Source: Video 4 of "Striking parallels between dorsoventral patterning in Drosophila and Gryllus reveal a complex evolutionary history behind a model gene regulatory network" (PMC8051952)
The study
The authors use parental RNAi (double-stranded RNA injected into adult females, whose eggs are then examined), live imaging and marker staining to test what BMP and Toll signalling do along the dorsoventral axis of the early cricket embryo.

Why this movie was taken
It is part of the live-imaging description of eggs with reduced BMP signalling. One egg is shown, labelled dpp2 RNAi (knockdown of Gb-dpp2, a BMP ligand); there is no control panel. The transgenic line expresses Histone2B:eGFP under a ubiquitously active promoter, so nuclei appear white on black. In normal eggs, widely spaced large nuclei belong to the extraembryonic serosa and more closely packed nuclei to the germ anlage. Anterior is left and ventral (the convex side) down, inferred from egg shape and the paper's other movies. The printed clock runs from 0 h to 45 h, covering egg stages 2.2 to 5. No scale bar is visible.

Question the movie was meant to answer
How do the cells of the early egg arrange and move over time when Gb-dpp2 is knocked down?

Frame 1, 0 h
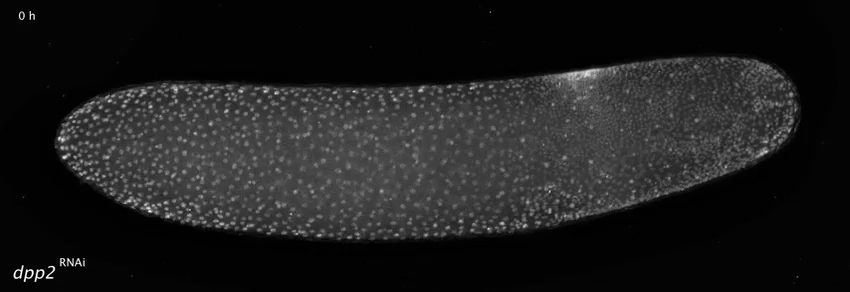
The cricket egg is a large yolk mass wrapped in a single layer of embryonic cells, seen here through Histone2B:eGFP in their nuclei. In normal *Gryllus*, that layer divides into two territories: a serosa of large, well-spaced nuclei that will enclose egg and embryo, and a germ anlage, whose cells crowd together toward the posterior and ventral side before the embryo sinks into the yolk. BMP ligands such as Dpp2 generally promote dorsal fates in insects, while Toll signalling promotes ventral ones. Lowering maternal and early *Gb-dpp2* by parental RNAi therefore tests whether BMP decides which cells around the circumference join the embryo, and how they move.

At stage 2.2 the two populations are already distinct. Large, evenly spaced nuclei cover roughly the anterior two-thirds, as presumptive serosa, while small, crowded nuclei occupy the posterior third, from the dorsal to the ventral edge and onto the posterior pole. Dorsal packing alone is not yet a sign of knockdown, because the study's control egg also has packed cells at its dorsal edge before condensation. The pole is more telling: here its nuclei are more than twice as dense as serosal ones, whereas in the control at a similar arrangement they are spaced like serosa. The posterior territory has therefore probably changed fate or shape, though staging between eggs is approximate. The few larger nuclei scattered among the small ones could be serosal, yolk or dividing cells.

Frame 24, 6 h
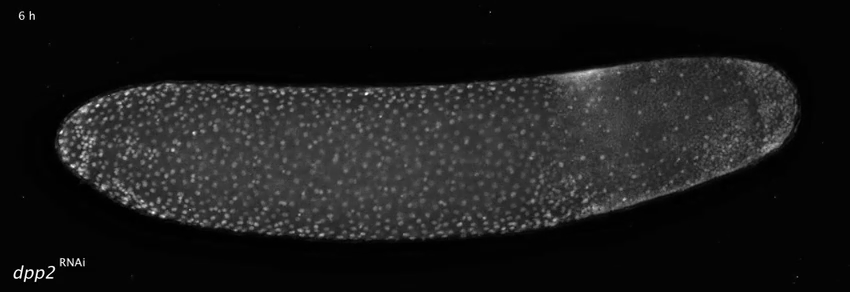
The germ anlage has begun to flow toward the posterior pole, although its margin still moves little. Its small nuclei travel about 0.3% of egg length per hour, and the serosal nuclei in front of them slightly faster, while cells on the posterior pole stay almost still. The sheet is therefore being compressed against a stationary cap, and its nuclei become finer and harder to resolve. The margin shifts by only 1–2% of egg length, mostly ventrally, as it sharpens. From about 4 h a dark, crescent-shaped strip separates sheet from cap; a shallow furrow or a local gap in nuclear packing could produce it.

Packed cells still reach the dorsal edge. That does not yet separate this egg from normal development, since the study's control egg keeps dorsal cells for several hours after reaching a similar arrangement before it clears them.

Near the ventral border, intermediate-sized nuclei already clustered at 0 h stay crowded. A few brief, bright spots there may be condensed mitotic chromatin, so division could contribute alongside convergence. The scattered large nuclei persist for hours and travel with the sheet at about its speed. Prolonged division is therefore unlikely, but whether they are yolk nuclei beneath it or cells attached to it remains open. At the anterior pole, serosal nuclei become more unevenly spaced, for reasons unclear here.

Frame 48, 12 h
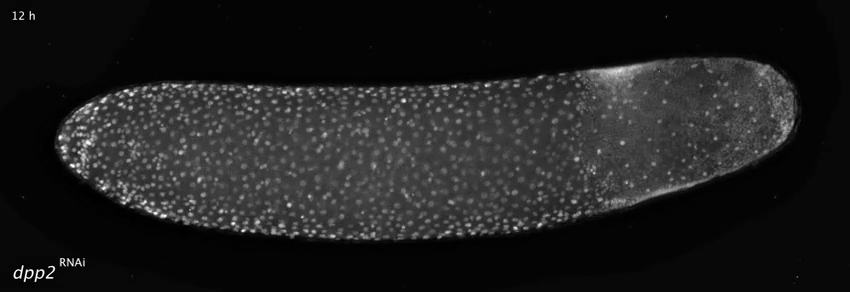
The germ anlage now moves fastest, and its anterior margin follows, advancing about 3–3.5% of egg length, mainly from about 7 h. Between 6 and 9 h the lateral sheet flows posteriorly at up to 0.8% of egg length per hour. Posterior and ventral cells also turn dorsally, sweeping up in front of the slow polar cap before slowing after 9 h. The serosa farther forward does not turn, so this is tissue movement rather than rotation of the egg. Unequal contraction around the pole, or flowing yolk dragging the sheet, could drive it.

The dorsal side does not empty, and the transient sweep runs opposite to ventral gathering. In the study's control egg the dorsal side clears over a comparable interval after a similar arrangement, so this persistence now supports the idea that dorsal cells behave like their embryonic neighbours when *dpp2* is reduced.

Widely spaced serosal nuclei occupy the vacated surface. They have become somewhat sparser since 0 h, so serosal cells are probably flattening and spreading; whether they push or are pulled cannot be told here. Small nuclei now line much of the border, consistent with compaction of the rim.

The scattered large nuclei join the same sweep, moving nearly 4% of egg length in mid-sheet but far less near the serosa, so they spread apart anteriorly and crowd near the cap. Yolk flow beneath the sheet or attachment to it could each explain this.

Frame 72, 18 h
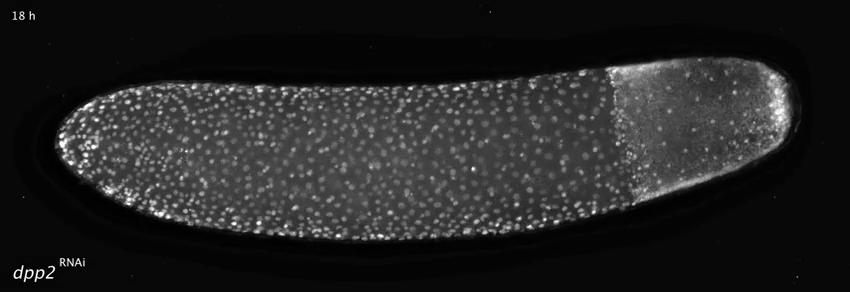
The germ anlage keeps shortening toward the posterior pole as a collar across the visible side, and its margin is becoming organised. The border advances at a fairly steady pace, by about 3.5% of egg length dorsally and 4% ventrally. Packed cells still reach the dorsal edge. From 12 to 15 h posterior dorsal cells do drift ventrally by about 1% of egg length, but this soon stops, so it is probably recoil from the earlier dorsal sweep rather than ventral gathering.

The once ragged border is now a sharp, nearly straight rim of nuclei, a narrow file dorsally and a broader band ventrally. Tension along the rim could straighten it: in *Tribolium* an actomyosin cable under tension lines the serosal margin (PMC7645651). A nuclear marker cannot show this.

From about 13 h, cells at the posterior pole concentrate into a bright cap. The pole flattens as it does so, drawing in from the egg's outline by nearly 1% of egg length. Crowding, tissue thickening or slight inward contraction would explain both changes; no fold is visible yet.

The scattered large nuclei swing back slightly and then almost stop from 15 to 18 h, while the rim and the small nuclei of the sheet continue posteriorly. This parting favours yolk nuclei beneath the sheet over attachment to it.

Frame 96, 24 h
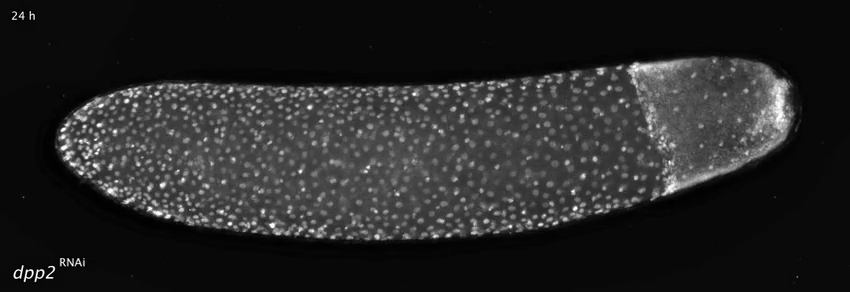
The germ anlage continues to shorten toward the posterior pole, but its margin no longer moves evenly. The ventral end advances by roughly 4% of egg length and the dorsal end by about 3%, so the rim tilts. Packed cells still fill the dorsal side, so the asymmetry is not dorsal clearing. Some dorsoventral difference in contractility, adhesion or resistance may therefore persist despite the knockdown.

Rim cells of intermediate nuclear size, loosely spread across the ventral half at 18 h, condense into a narrow, dense band, which bends partway along from about 21 h. Uneven local tension or crowding could cause this, so the rim is less uniform than the straight edge noted earlier. Serosal cells follow directly behind it without a gap. From about 21 h a minority of bright nuclei in the serosal region begin to change place between images, the first sign there of cells moving independently of the sheet.

The scattered large nuclei behind the rim drift posteriorly by only about 1% of egg length, less than the small nuclei around them, further supporting yolk nuclei. At the posterior pole, the dense cap extends anteriorly and its dorsal part bulges outward again, leaving a notch at the dorsal shoulder by about 20 h. This might be early infolding, but a surface view cannot confirm it.

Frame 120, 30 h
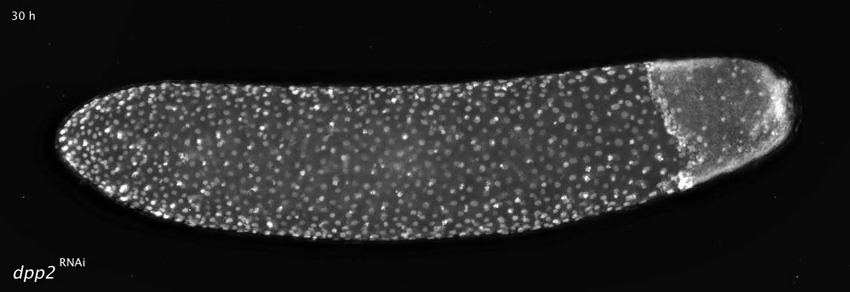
The germ anlage keeps shortening toward the posterior pole, but more slowly. Its dorsal and ventral ends each advance by about 2% of egg length, while the rim just dorsal to the ventral edge advances about 3.5%. The fastest part has thus moved off the ventral edge, and the rim curves there. Packed cells still reach the dorsal edge, and serosal cells follow the rim without a gap, consistent with dorsal cells remaining in the germ anlage.

At the ventral margin, rim cells gather from about 27 h into a dense knot that is conspicuous by 30 h and lags behind its faster neighbours. Crowding at a local point of resistance, or cells piling up or beginning to fold, could produce this; nuclei alone cannot distinguish them.

Across the serosal region, many bright nuclei now move about, peaking near 25–26 h, when over 40% of the brightest are displaced within half an hour while smooth serosal nuclei between them hold their pattern. These are probably yolk cells becoming motile beneath the serosa, though a nuclear marker cannot show their depth.

The scattered large nuclei inside the anlage stay nearly still while the small nuclei of the sheet keep moving posteriorly, favouring yolk nuclei. The dense posterior cap persists and its dorsal notch does not clearly deepen, giving no further support for infolding there.

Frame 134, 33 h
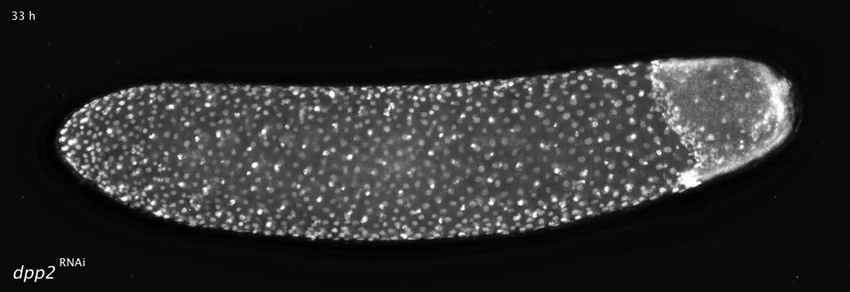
The germ anlage is still a posterior collar spanning the visible side, but its rim is now thickening more than it advances. Dorsal and ventral margins move posteriorly by only about 0.5–1% of egg length in 3 h, roughly the slow pace of the previous interval or a little less. Dorsal cells remain packed, with no ventral clearing.

The rim's narrow dorsal file spreads into a band several nuclei wide, its edge turning ragged only at about 33 h, and the ventral knot broadens and brightens. Rim cells are probably accumulating as the collar is drawn onto the tapering pole, where it has less circumference to occupy; tissue folding or division could contribute. A change this recent says little about tension along the rim. The intermediate-sized nuclei may be presumptive amnion, but no marker here identifies it.

Serosal cells still adjoin the rim without a gap, and the bright motile nuclei among them become much quieter by 33 h. The posterior cap and its dorsal notch are little changed, so invagination remains unproven.

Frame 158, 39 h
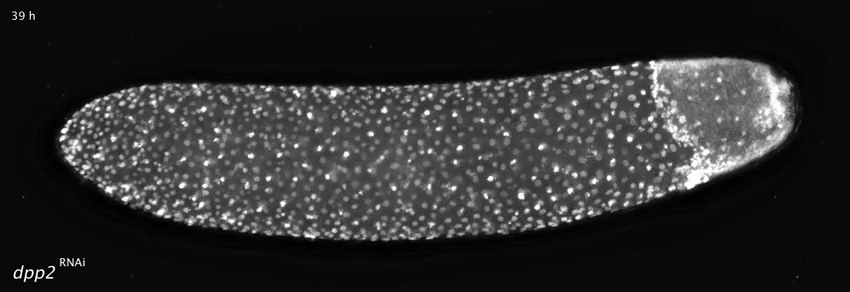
The germ anlage has almost stopped shortening and now sits as a stalled collar near the posterior pole. Neither its dorsal margin nor its ventral knot advances by more than about 0.5% of egg length in 6 h, and the scattered large nuclei inside it slip slightly anteriorly. Dorsal cells remain packed, so the late ventral clearing that would argue against their germ-anlage behaviour has not appeared. Serosal cells still abut the rim, with no sign of the serosa closing over the embryo.

Rim cells nevertheless keep rearranging: the margin tightens into a smooth arc by 35–36 h, then becomes scalloped again by 39 h, and small nuclei spread loosely dorsal to the ventral knot. Fluctuating contraction against crowded cells, or resistance from the serosa, could explain continued remodelling without advance.

The posterior cap becomes more uneven and clumped. By about 38 h a darker cleft at its dorsal shoulder sets off an outer lobe from a bright inner band. Folding is the likeliest reading and crowding the main alternative; how deep the tissue reaches cannot be seen.

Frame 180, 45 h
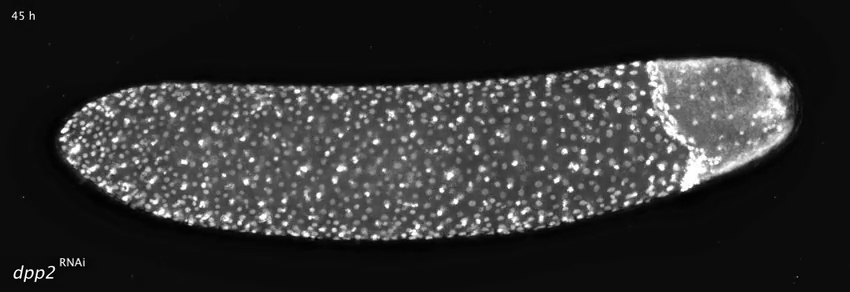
The germ anlage has stopped shortening and remains a collar near the posterior pole, while its margin condenses into a compact cord. From about 41 h, the scalloped rim resolves into a smooth, continuous band two to three nuclei wide, and the loose cells beside the ventral knot draw into it. Both ends of the rim hold or slip anteriorly by no more than about 1% of egg length, so compaction no longer produces advance. Rim tension balanced by serosal or yolk resistance could explain this, but adhesion between rim cells would also serve.

The posterior cap continues to break into bright lobes separated by dark clefts, which suggests folding, although depth is not shown. Packed cells still reach the dorsal edge, and neither serosal closure nor sinking is visible. Across 45 h, the anlage thus contracted axially without lasting ventral gathering. That fits loss of normal dorsoventral polarity, though the persistent ventral knot and tilted rim show that symmetry is incomplete.

In the serosal region, smooth oval nuclei stay put, and the brighter, irregular nuclei among them now mostly hold their places too, after the burst of movement at about 24–31 h. They are probably yolk cells beneath the serosa.

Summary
The early cricket egg is a yolk mass covered by one cell layer, which divides into a spreading serosa and a condensing germ anlage. BMP ligands generally promote dorsal fates in insects. With *Gb-dpp2* reduced, small, packed nuclei already occupy the posterior third at 0 h, from dorsal to ventral edge and over the pole. From the start this sheet flows posteriorly against a nearly still polar cap. From 6 to 9 h it moves fastest and its posterior part sweeps dorsally, and the margin begins to advance from about 7 h. Serosal cells occupy the surface it leaves. By 18 h its ragged border is a sharp rim. The pole flattens and brightens from about 13 h and is notched by about 20 h. The ventral end leads from 18 to 24 h, tilting the rim, and a dense ventral knot forms from about 27 h. Advance slows after 24 h and nearly stops after 33 h, with the anlage reduced to the posterior 15–20% of the egg. The rim keeps remodelling and condenses into a cord from about 41 h, while the cap splits into lobes. Neither serosal closure nor sinking into the yolk is visible.

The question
The germ-anlage cells form a posterior cap that contracts along the anteroposterior axis, without clearing the dorsal side or lasting ventral gathering. The serosa expands behind them without a gap. The movie shows this clearly, with the border moving mainly between 7 and 33 h. It only partly explains it. In the study's control egg packed cells also reach the dorsal edge at first, but they clear ventrally some 8–10 h later, so the lasting dorsal packing, not its presence at 0 h, is the difference. Another *dpp2* egg and a *tkv* knockdown egg also contract axially, which supports a knockdown effect. *Toll1* knockdown eggs do so too, so axial contraction reports lost dorsoventral polarity, not which fate the cells took. Nuclei do not report fate, and the far side is hidden.

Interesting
1. Rim cells gather into a ventral knot from about 27 h, which persists to 45 h. It could mark residual dorsoventral polarity or a local fold. I am confident it exists, but not of its cause; the other *dpp2* egg shows no clear knot. Toll-target and amnion markers, optical sections and several eggs scored for its position would test this.

2. The rim condenses into a cord after advance has stopped (about 41–45 h), whereas the *tkv* egg's tissue becomes covered by serosa. Contraction may be balanced by serosal or yolk resistance, cells may simply adhere more tightly, or closure may be late in this egg. My confidence in any mechanism is low. Imaging myosin and F-actin, then laser-cutting the rim or nearby serosa and measuring recoil, would separate these.

3. Large nuclei within the anlage travel with the sheet until about 12 h, then part from it and nearly stop. Bright nuclei in the serosal region move in a burst at about 24–31 h and then quieten. Both are probably yolk cells beneath the surface. My confidence is moderate. Light-sheet imaging with a membrane marker would show their depth and whether they are separate cells.

